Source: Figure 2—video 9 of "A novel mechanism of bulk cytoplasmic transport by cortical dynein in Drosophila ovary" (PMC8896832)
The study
The oocyte receives material from its sister nurse cells through cytoplasmic bridges called ring canals. The authors film live, dissected egg chambers and test what motor proteins do in this transport.

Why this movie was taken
To compare mitochondria in three genotypes: control, zip-RNAi (knockdown of myosin-II heavy chain) and Dhc64C-RNAi (knockdown of dynein heavy chain). Mitochondria carry Mito-MoxMaple3, photoconverted over the whole field before filming (gray/white). Ring canals are labelled with GFP-Pav (magenta). Imaging is by spinning-disk confocal microscopy. The file opens with a title card; the last frame is a single panel with a clock at 300 sec, so the genotypes are probably shown one after another, but the order and any close-ups are unconfirmed, and that frame prints no genotype. The clock may restart with each clip. Egg chamber stage and frame interval are not given for this movie. Scale bars 50 µm.

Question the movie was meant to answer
How do mitochondria behave in and around the ring canals in each genotype, and does this differ between them?

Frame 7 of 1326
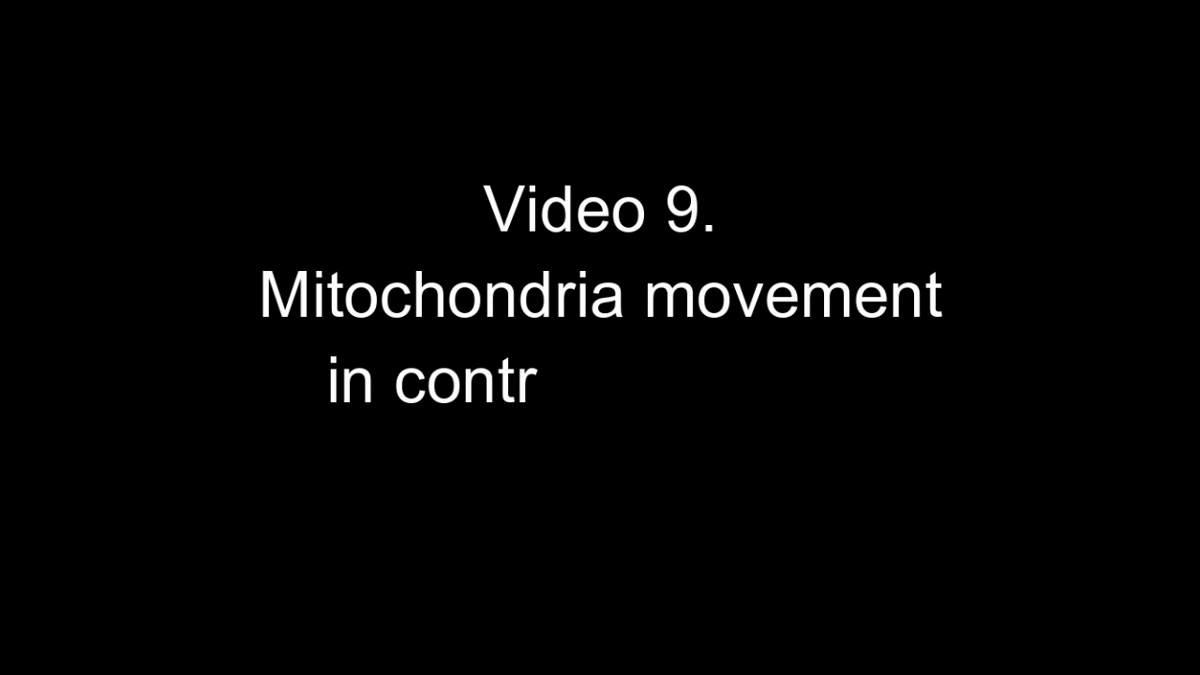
The Drosophila egg chamber is a germline cyst of sixteen sister cells, fifteen nurse cells and one oocyte, wrapped in somatic follicle cells. Incomplete divisions leave the sisters joined by ring canals, actin-lined bridges that carry Pavarotti, the kinesin-6 that GFP-Pav marks here. From other work, the polyploid nurse cells make RNA, protein and organelles, mitochondria included, and pass them to the oocyte, slowly at first and then in a rapid late "dumping" phase that greatly enlarges it.

Two motors could drive that flow. Myosin-II could contract the nurse cell cortex and squeeze cytoplasm through the canals, while dynein could haul cargo along microtubules, or, if anchored at the cortex, move the microtubules themselves and drag cytoplasm with them. Knocking down zip or Dhc64C removes one or the other. If pressure from myosin-II is essential, mitochondria should stall in zip-RNAi; if dynein is, they should stall in Dhc64C-RNAi. Mitochondria are useful tracers, though their motion alone may not separate direct hauling from bulk flow.

No cells are visible yet: the frame holds only a title card, still being written out, announcing mitochondrial movement and apparently starting to name the control. The state of the tissue, its stage and its transport are therefore still unknown.

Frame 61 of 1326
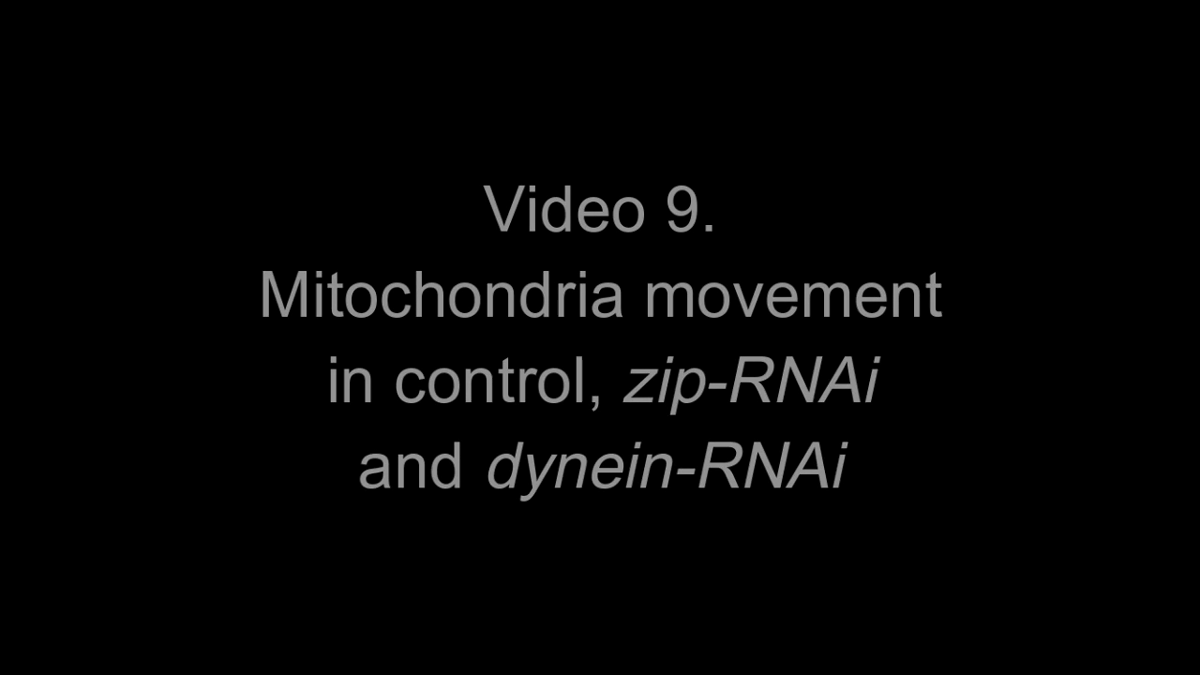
No egg chamber has appeared yet, so nothing can be said about mitochondrial transport; the title card has only finished writing itself and begun to fade. It now names all three conditions, control, zip-RNAi and dynein-RNAi, the last being the Dhc64C knockdown. If the clips follow that order, which the card suggests but does not prove, the control comes first and sets the normal speed and direction of mitochondria through the ring canals.

The comparison will need care, because RNAi depletes rather than deletes a motor. Persistent movement in zip-RNAi would argue against a major role for myosin-II only if the knockdown is strong, while a stall in Dhc64C-RNAi could reflect lost transport or, if dynein was depleted early, a cyst that developed abnormally.

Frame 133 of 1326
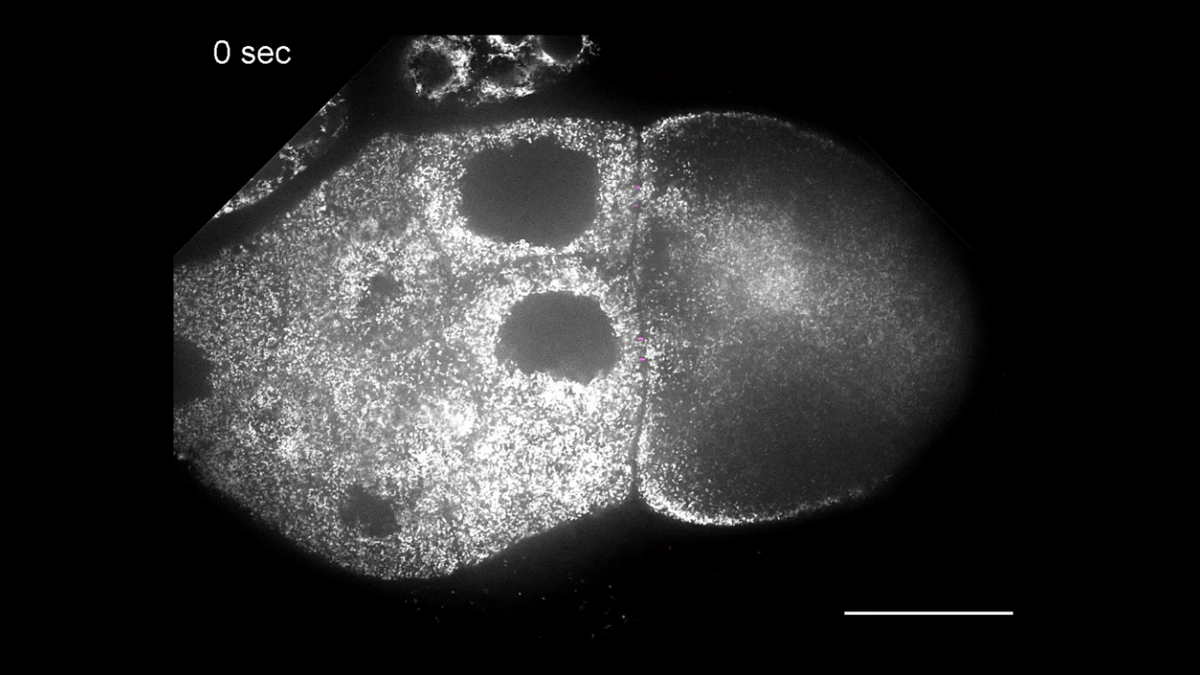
The control egg chamber is still well stocked on the nurse cell side. Mitochondria pack the nurse cell cytoplasm and crowd around the large, smooth-edged dark nuclei, which exclude the label. The oocyte fills roughly the posterior 40% of the visible chamber, whose anterior end is cut off, so this is probably about stage 9 to 10. Other work separates slow streaming, up to stage 10A, from the rapid emptying of nurse cells that starts from about stage 10B [PMC12915960].

GFP-Pav marks two ring canals on the nurse cell–oocyte boundary. Each is cut edge-on as a pair of spots about 6 µm apart, an opening far wider than a single mitochondrion. Mitochondria sit at both openings, and a faint plume extends from the upper canal into the oocyte, as recent delivery would produce. Oocyte mitochondria also line the anterior and lateral cortex, while the central haze may be partly out-of-focus signal through yolky cytoplasm.

This is time zero, so direction and speed remain unknown. The clip is titled control, which confirms it comes first.

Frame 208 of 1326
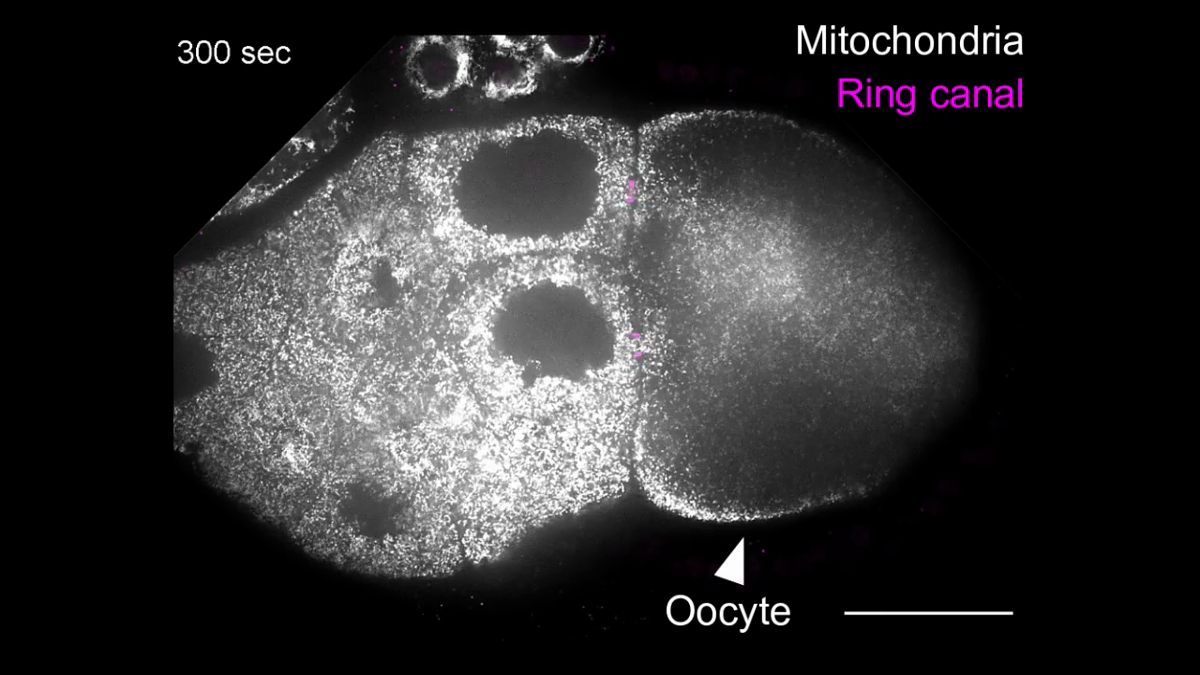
The control nurse cells keep their cytoplasm in motion for five minutes without visibly emptying. The mitochondrial pattern is rearranged within 15 sec, while nurse cell and oocyte sizes hold nearly constant. This fits the slow, pre-dumping phase better than a rapid squeeze, although five minutes is short for judging volume.

Mitochondria at the ring canals move into the oocyte. Just beyond the lower canal they travel away from the opening at roughly 50 nm/s on average, and at the upper canal they drift inward more slowly, while the nurse cell cytoplasm elsewhere churns without one shared direction. The upper plume nevertheless grows weaker, and that canal's GFP-Pav spots draw closer and join, so the canal has probably tilted or shifted in the focal plane; I would not read this as halted delivery.

The lower nucleus gains a notched, mitochondria-free bay, and a cleft sharpens where nurse cells meet at the surface. Moving cytoplasm or cortical tension could cause these, as could slight focal drift. Neither motor is singled out yet.

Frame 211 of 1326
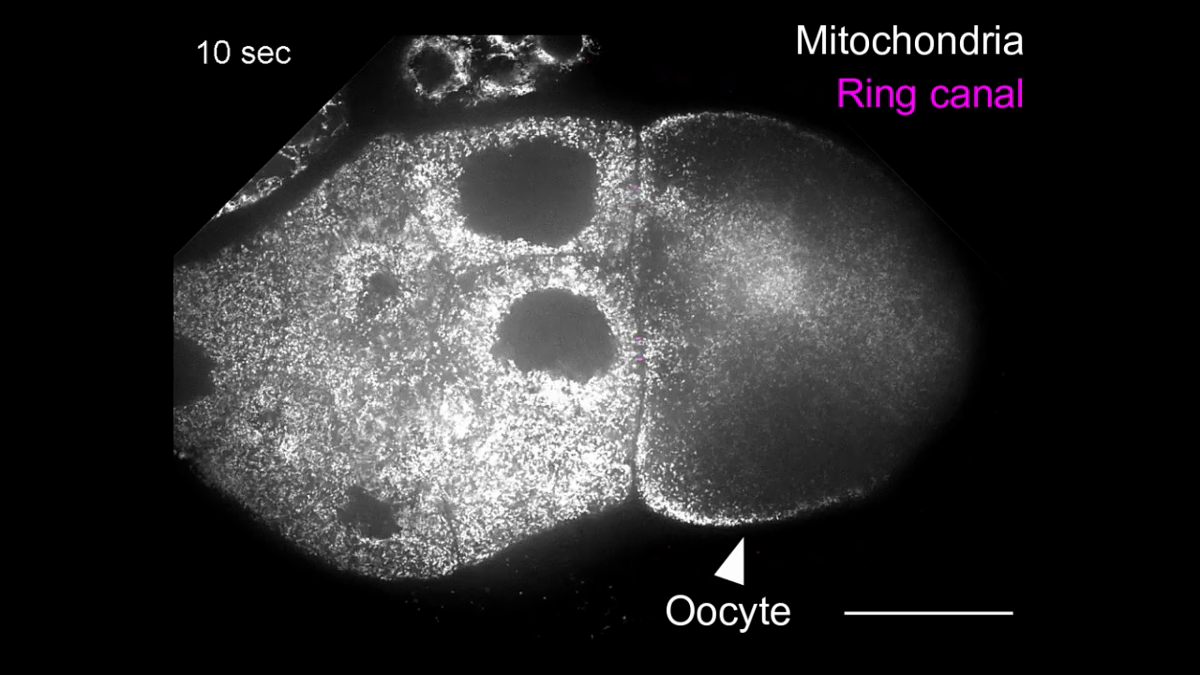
The control egg chamber has not snapped back to an earlier state. The clock reads 10 sec, and the same nurse cells and oocyte are shown, so the control recording is replaying. The smoother lower nucleus here precedes the notched one at 300 sec, and mitochondria gathering again at that nucleus's edge are not a recovery.

Read in true order, the replay supports the earlier picture. Between 10 and 300 sec the nurse cells reorganise their mitochondria around nuclei that deform locally, while the lower ring canal stays open at about 6 µm with mitochondria on both sides. A stable canal with a shifting mitochondrial crowd fits cytoplasm moving through a fixed opening toward the oocyte. The upper canal's GFP-Pav is fainter at 10 sec than at 300 sec, the reverse of bleaching, so a tilt or focus shift remains the likeliest reason for its changing appearance. No motor is tested yet.

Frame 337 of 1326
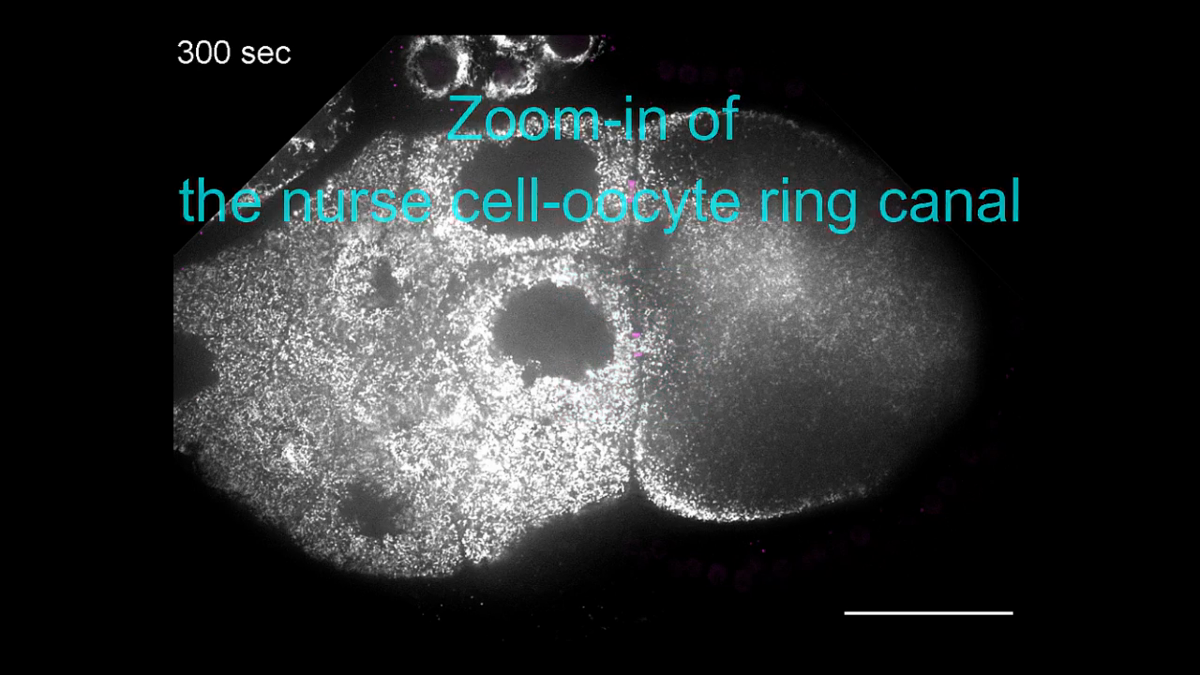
The control egg chamber keeps its nurse cell cytoplasm stirring at nearly constant volume, with no squeeze that empties it. Over the replayed five minutes mitochondria reshuffle around the nuclei and continue to stream from the lower canal into the oocyte, while the nurse cell-oocyte boundary barely moves. A small bay is already present on the lower nucleus's edge by 115 sec and is clear at 300 sec, and the upper nucleus's outline also becomes more scalloped. Local forces from moving cytoplasm could indent the nuclei, though a small focal change is possible.

The lower ring canal holds its width, with mitochondria on both sides, and the movie now singles it out for a close-up. The clock has stopped at 300 sec, so the pause is not stalled transport.

GFP-Pav brightens as faint signal also emerges around the oocyte, which suggests that display rescaling contributes. The upper canal's two edges also close from about 5.6 to 4 µm and then join, so that canal has tilted or shifted in focus as well. Neither effect requires Pavarotti recruitment.

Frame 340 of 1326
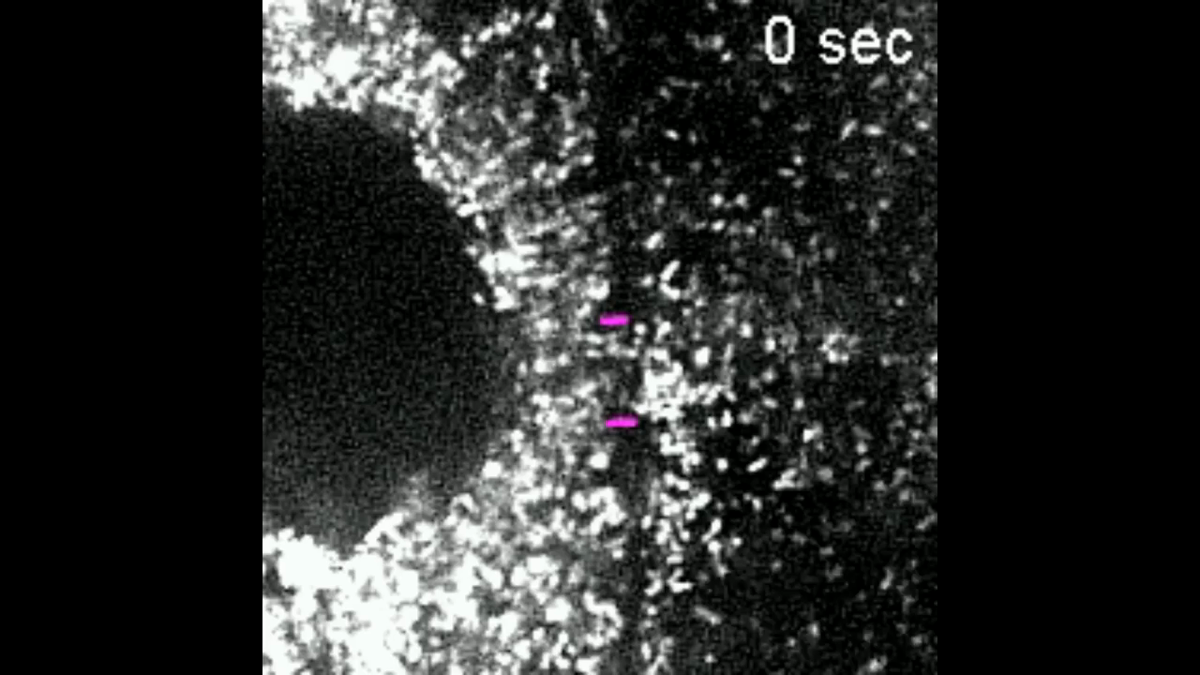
The control nurse cell keeps an open route into the oocyte, and mitochondria now appear to occupy the ring canal itself. Between its GFP-Pav edges, about 6 µm apart, a few lie in the lumen, some lengthwise along the canal axis, while a dense group sits just beyond it in the oocyte and extends along the cortex. Elsewhere a mitochondria-poor strip marks the nurse cell-oocyte boundary, so the canal looks like the local gateway. The oocyte cluster fits the oocyte-ward movement in the wide view, with delivery that outpaces dispersal, though docking there could add to it.

Between the nucleus and the boundary, beside the canal, mitochondria line up in parallel rows. Flow, microtubules or motion blur could align them. So could actin cables, which in other work span from cortex to nucleus by stage 10B and keep nuclei from plugging canals [PMC12915960], but neither filament is labelled.

The clock restarts at 0 sec, so differences from the 300 sec view are not progress.

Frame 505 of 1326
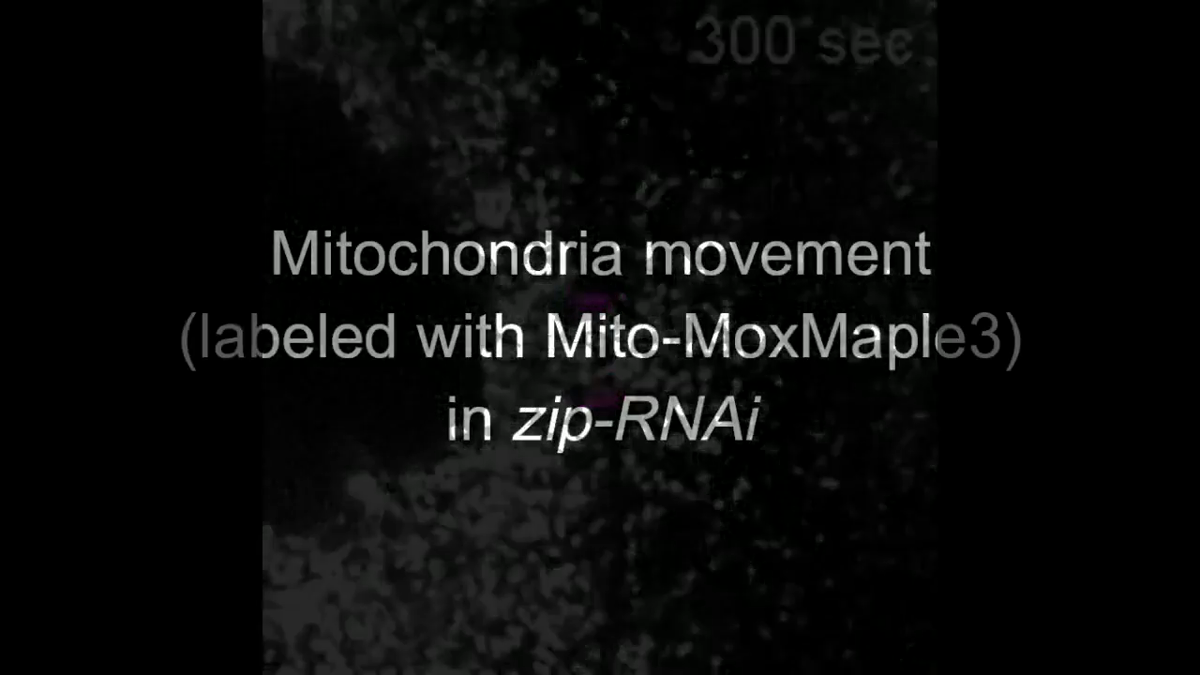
The control nurse cell is delivering mitochondria into the oocyte. Over 5 sec steps, mitochondria just beyond the ring canal move away from it at about 120 nm/s, slowing to about 30 nm/s some 6 µm deeper, as a jet would on entering a large cell; the speed is similar early and late in the recording. The nurse cell cytoplasm away from the canal churns with no steady direction. In clock order, the mitochondria begin as a compact group hugging the canal and cortex at 0 sec, loosen by about 65 sec, and form a broader fan reaching about 9 µm in by 185-215 sec, roughly held to the end. Their density near the opening does not fall, so the nurse cell replenishes what leaves.

The canal stays about 6 µm wide, so supply does not require it to dilate. The rows beside the nucleus become less distinct, which suits shifting flow better than fixed actin cables. The nuclear edge facing the canal flattens by 300 sec, perhaps pushed by cytoplasm or cytoskeleton.

Neither motor is tested by this control. The zip-RNAi title now fading in begins the myosin-II test: a similar oocyte-ward stream there would argue against myosin-II as the main driver.

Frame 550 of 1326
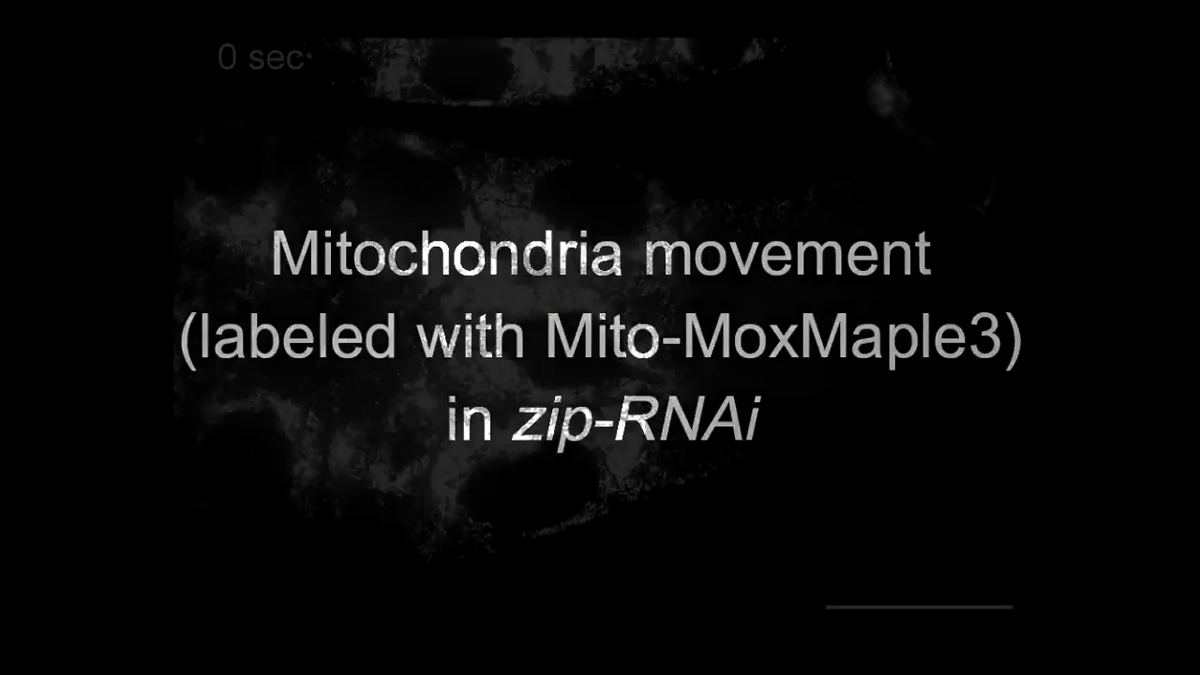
The zip-RNAi egg chamber comes into view with its nurse cells apparently intact. Mitochondria fill the cytoplasm between several large nuclei, some roughly 30 µm across, much as in the control, so knocking down myosin-II heavy chain has not prevented these cells from growing or from stocking mitochondria. Part of a neighbouring chamber lies alongside it.

The dim region on the far side of the nurse cells is probably the oocyte, but the image is still fading in, so its low signal cannot be read as failed delivery. GFP-Pav is not yet discernible, which leaves open whether the ring canals have normal width or lie in this plane.

The clock reads 0 sec, so no motion has been shown and myosin-II remains untested. The useful comparison will be whether mitochondria reshuffle in the nurse cells and fan out beyond a canal within 300 sec, as in the control.

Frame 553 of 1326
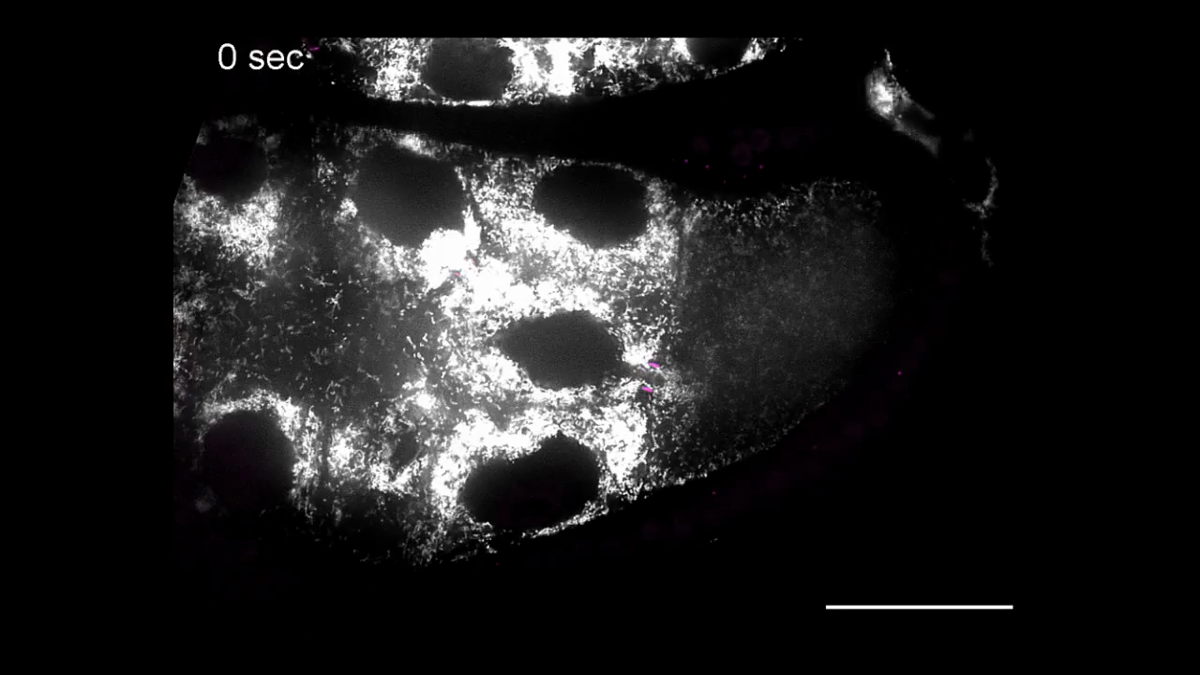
The zip-RNAi cyst has built open ring canals of normal width. GFP-Pav marks one pair of edges about 6-7 µm apart at the nurse cell-oocyte boundary, and a fainter pair of similar spacing deeper among the nurse cells, probably a nurse cell-nurse cell canal. If transport falters here, narrow canals are therefore unlikely to be why. Myosin-II normally helps cells divide, so the knockdown probably took hold after the cyst's divisions or is incomplete.

Mitochondria crowd most densely on both sides of the inner canal, as cargo converging on a gateway or a local jam would look. At the oocyte canal they pack the nurse cell mouth, beside a nucleus that tapers toward it, with a faint spread just beyond.

The dim region is indeed the oocyte, with sparse mitochondria mainly along its cortex and near the boundary. That contrast alone does not show failed delivery, since stage and yolk also affect it. The clock still reads 0 sec, so myosin-II remains untested.

